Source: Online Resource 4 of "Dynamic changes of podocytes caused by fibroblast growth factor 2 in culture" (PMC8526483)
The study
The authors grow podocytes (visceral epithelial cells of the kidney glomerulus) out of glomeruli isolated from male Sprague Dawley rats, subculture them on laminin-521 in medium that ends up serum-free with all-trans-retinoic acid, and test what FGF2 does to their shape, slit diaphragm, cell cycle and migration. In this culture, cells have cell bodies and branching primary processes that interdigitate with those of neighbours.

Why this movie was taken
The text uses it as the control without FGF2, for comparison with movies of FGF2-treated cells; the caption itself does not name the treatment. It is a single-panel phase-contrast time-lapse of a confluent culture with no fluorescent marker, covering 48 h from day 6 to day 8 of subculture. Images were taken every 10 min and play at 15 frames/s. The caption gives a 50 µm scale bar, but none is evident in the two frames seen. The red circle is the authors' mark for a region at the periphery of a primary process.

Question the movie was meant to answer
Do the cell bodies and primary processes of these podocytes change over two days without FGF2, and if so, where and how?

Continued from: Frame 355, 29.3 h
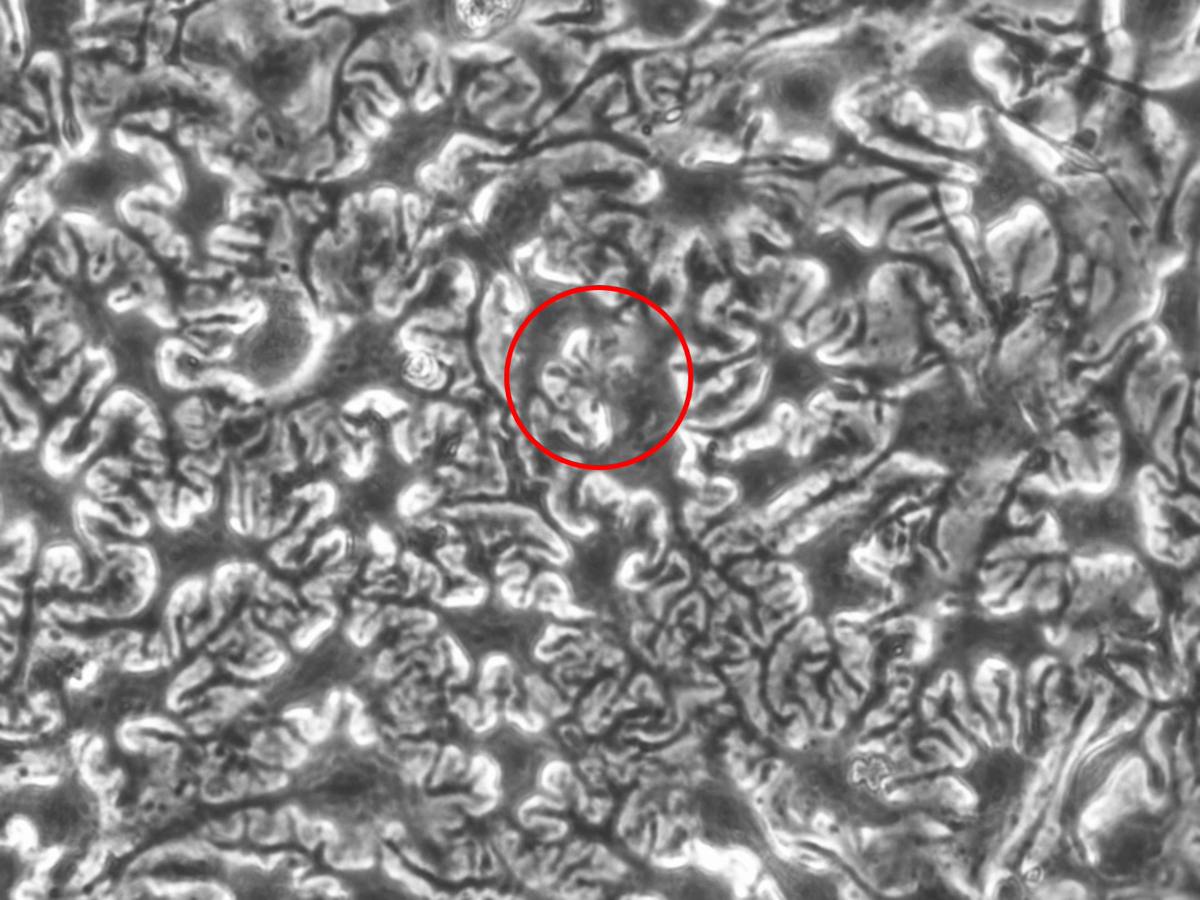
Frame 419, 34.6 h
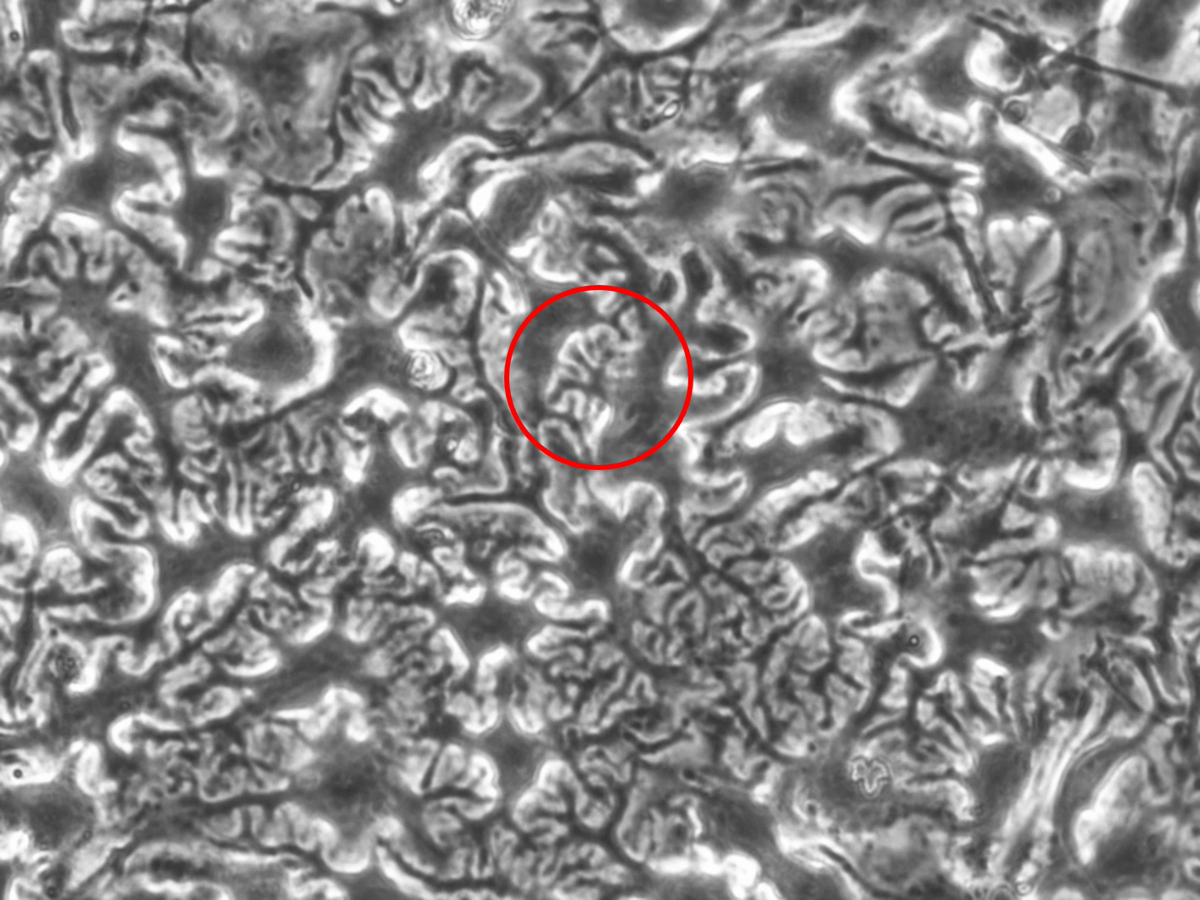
The podocytes keep redrawing their contacts by local projection and withdrawal, while cell bodies stay in place without visible division. The rounded lobe beside the long straight process carries a clear notch by about 31 h, which deepens by 33–34.6 h and makes the lobe heart-shaped. A small projection from the neighbour above has probably indented it, although the lobe's own margin could be folding inward. The straight process persists, again showing that shafts outlast their surroundings.

Below it, the granular cell body stays dark and gains a clearer outline, and the mottled lobe on its left becomes smoother and paler from about 32–33 h, as fine projections there probably retract or flatten. A larger change is under way just above and to the right of the circle. There a cell body becomes edged by pale, speckled cytoplasm and the folds beneath it blur, so this cell is probably flattening over its former interdigitations.

In the circle, short folds first fan out into a taller, scalloped border beside more even grey cytoplasm. At about 34.5 h its outer edge thins and begins to part midway. Interdigitation is rebuilt here while it simplifies nearby, which fits locally controlled actin and adhesion turnover, though neither is labelled.

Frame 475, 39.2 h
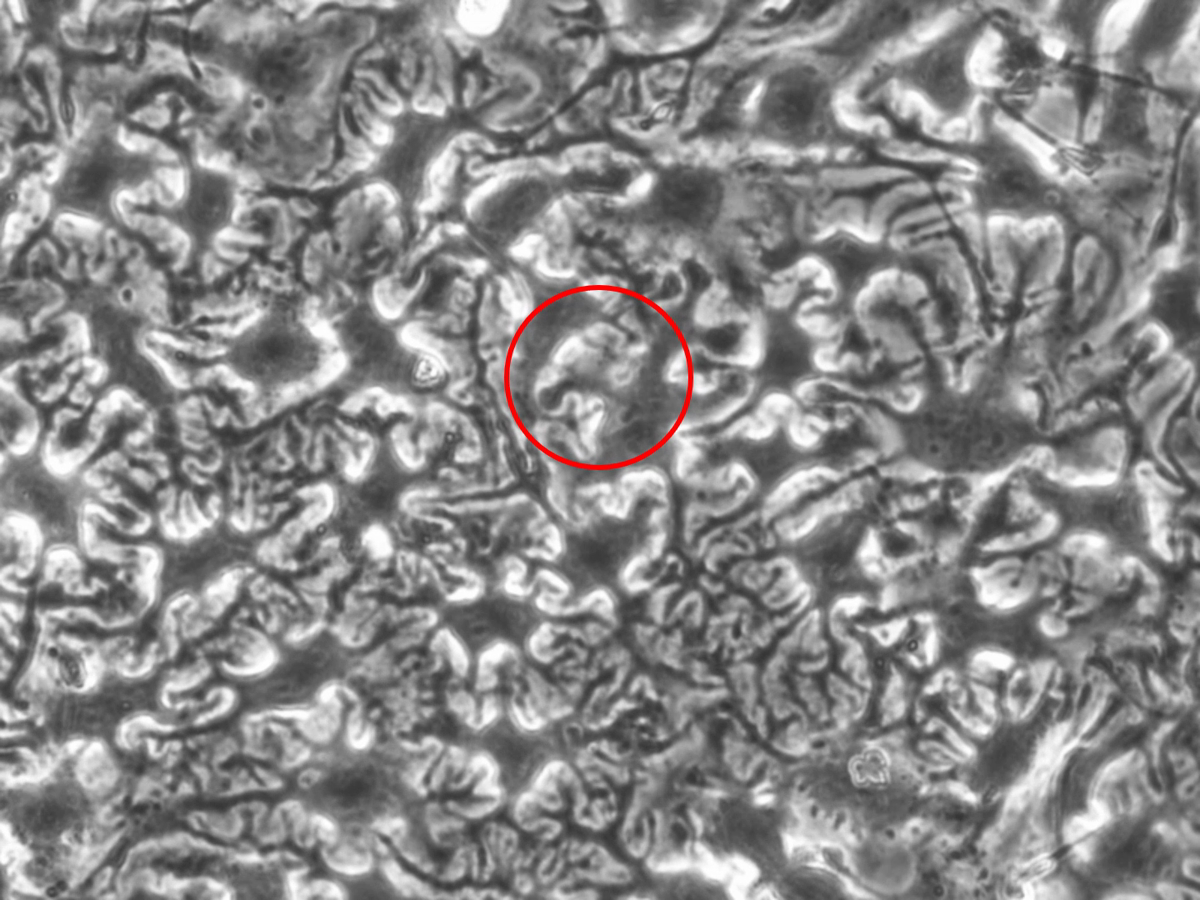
The podocytes keep simplifying some contacts while bodies and main shafts stay in place, without visible division. The broadest smoothing is beside the cell body above and to the right of the circle: pale, speckled cytoplasm now surrounds its dark centre where lobes and fingers interlocked before. The cell has probably spread as a thin sheet, although a neighbour sliding over it would look similar. Below the granular cell body, a tall, winding border between two processes shortens from about 36–37 h, and by 39 h grey cytoplasm occupies much of its path. Beside it, a dark arm broadens into a wedge, while the fan of lobes below loses several fingers and becomes a smoother, rounder lobe. One process apparently thickens as nearby fine projections withdraw, which fits local redistribution of actin and cytoplasm.

In the circle, the parting of the scalloped border widens by 36–37 h into upper and lower lobes around a dark projection. By 38–39 h a thin bright arc curves round its blunt tip, so the border probably bows round an advancing projection, as at 14–16 h, and the cells need not lose contact. The long straight process and the comb of lobes to the lower left persist, so the smoothing remains local.

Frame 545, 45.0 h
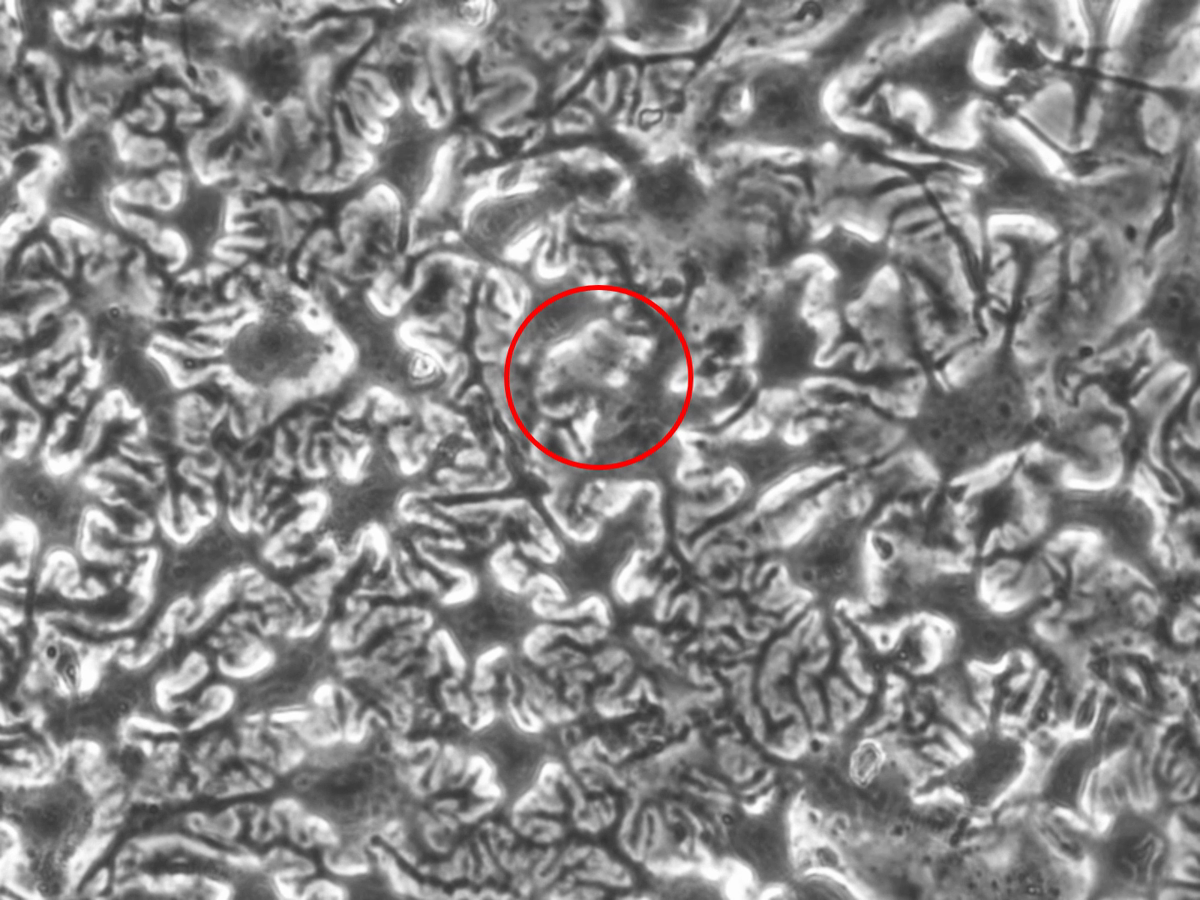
The podocytes restore relief at some contacts where it had recently been smoothed, so flattening there is reversible. Below the granular cell body, the grey sheet that had covered the winding border gives way by about 42 h to a thicker, dark process with a defined edge. From about 43 h, the wedge-shaped arm above it sends a slender strand down beside a rounded pale lobe, and this persists to 45 h. Just below, a blunt projection indents an angular lobe, which curves around it. Local actin assembly probably drives such advances while the neighbouring margin yields. The heart-shaped lobe beside the long straight process loses its notch and is broad-topped again by 45 h. By contrast, the thin sheet above and to the right of the circle stays spread, with few folds left.

At the far lower right, a broad, bright diagonal border narrows as darker cytoplasm takes its place. The round body crossing there at 40–43 h travels several tens of micrometres over the layer and leaves, so it is probably a loose cell or debris, not a dividing podocyte.

The circled contact keeps its dark notch, and its upper lobe flattens further with fainter folds. Most cell bodies and the long straight process hold their places, without visible division.

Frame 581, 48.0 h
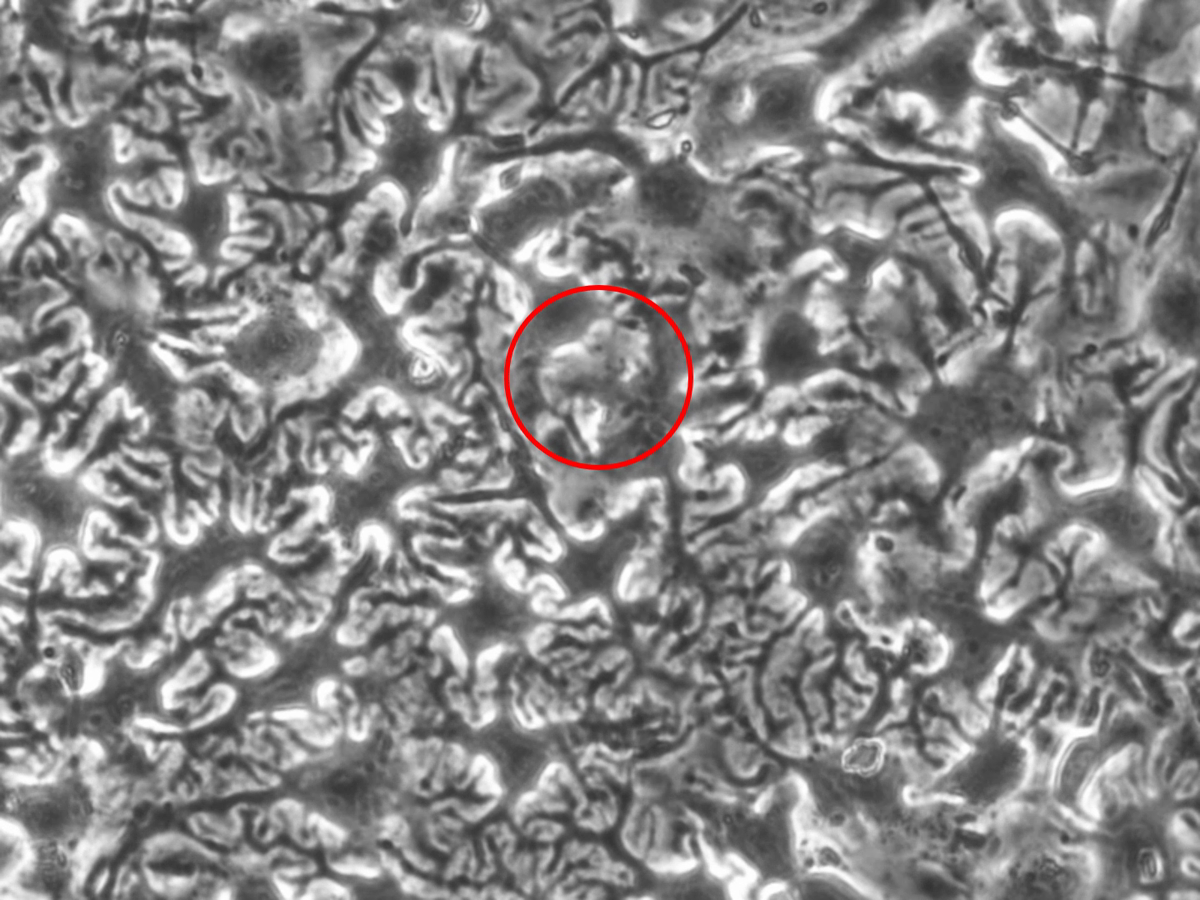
The podocytes end the two days still remodelling their margins within a largely fixed framework. Below the granular cell body, the broad, mottled wedge condenses from about 46 h into a narrower, darker process with a smoother border, while branching strands sharpen in the lobe beneath it. Farther down, an angular lobe is divided into narrow, parallel fingers by about 46.5–47 h, and these persist to 48 h. Neighbouring projections have probably grown into it, so fine interdigitation is still being built late in the movie.

In the circle, the dark gap between the upper lobe and the wedge narrows and pale cytoplasm nearly bridges it, though the tight early zigzag does not return.

Most bodies and main shafts, including the long straight process, keep their places; over 48 h most dark bodies shift only a few micrometres, and I have seen no clear division. The total length of dark process outlines stays within about 3% of its starting value, so local losses and gains of folding nearly balance. Without FGF2, then, these cells change mainly at process edges and side arms, over hours and often reversibly, although the cell spread above and to the right of the circle has not recovered its folds. Local actin and adhesion turnover probably drives this; slit-diaphragm remodelling remains untested here.

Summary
Podocytes mesh through branching primary processes; in the glomerulus, slit diaphragms bridge the finer contacts between foot processes. In this culture, most cell bodies and main process shafts kept their relative positions for 48 h, most bodies shifting only a few micrometres, while margins, tips and side arms were repeatedly rebuilt. Small edge changes were visible by 1.2 h. In the circle, the upper folds of a tight zigzag merged by 6 h and did not re-form by 12 h. The contact opened round a dark projection from about 14 h and closed into a crescent at 21–22 h. It stayed joined, folding more deeply, until about 34 h, then parted again and ended as a pale contact with few folds. Elsewhere, a side arm appeared at 9–10 h and was lost by 16 h, and a lobe split into narrow fingers at 46.5–47 h. Above and to the right of the circle, one cell lost many folds as it flattened from about 30 h and did not recover. Total dark process outline stayed within about 3%, so local losses and gains nearly balanced. Actin and adhesion turnover at the edges, on a core that in podocytes contains microtubules and intermediate filaments (PMC4598083), would explain this, but none was labelled. No clear division was seen.

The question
Yes: without FGF2 these podocytes change, mainly at the periphery of primary processes and in their side arms, by folding, projection, withdrawal and apparent flattening, often reversibly. Most bodies stay in place, though some change in outline or darkness, so they are not wholly static. The circle shows the edge changes at 0, 6.1, 16.2, 26.3, 34.6 and 48.0 h; matching bodies and shafts across those frames shows the stable framework. The movie answers "whether" and "where" clearly, but "how" only partly, because phase contrast cannot separate retraction from flattening or overlap, or show slit diaphragms. In the paper's FGF2 movies, dark process outline falls by about 9% at 10 ng/ml and 24% at 40 ng/ml over the same period, so the near balance here is not simply what two days in culture always gives. With one field each, this is a comparison, not a test.

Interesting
1. The circled contact opened twice, at about 14–21 h and again from 34 h, each time round a dark projection with a thin border at its tip. Opposing margins may compete for space through local bursts of actin assembly. I am confident of both openings, not the cause. Live actin imaging with border tracing, then Arp2/3 or myosin inhibition, could test it.

2. Neighbouring contacts behaved differently: a comb of lobes to the lower left persisted at 39 h while others smoothed. Adhesion or junction maturity may set local stability. I am fairly sure of the unevenness, but the mechanism is a guess. Tracking tagged vinculin and nephrin alongside border movement, and varying laminin-521 density, would test it.

3. Grey sheets replaced folded borders. Below the granular body a dark process returned by 42 h, whereas the sheet above and to the right of the circle stayed spread to 48 h. Cells may flatten and rethicken, or slide thin margins over one another, which could disturb junctions. I am moderately sure that one recovered and the other did not, and unsure which process causes it. Mosaic membrane labels with confocal sections would distinguish them.

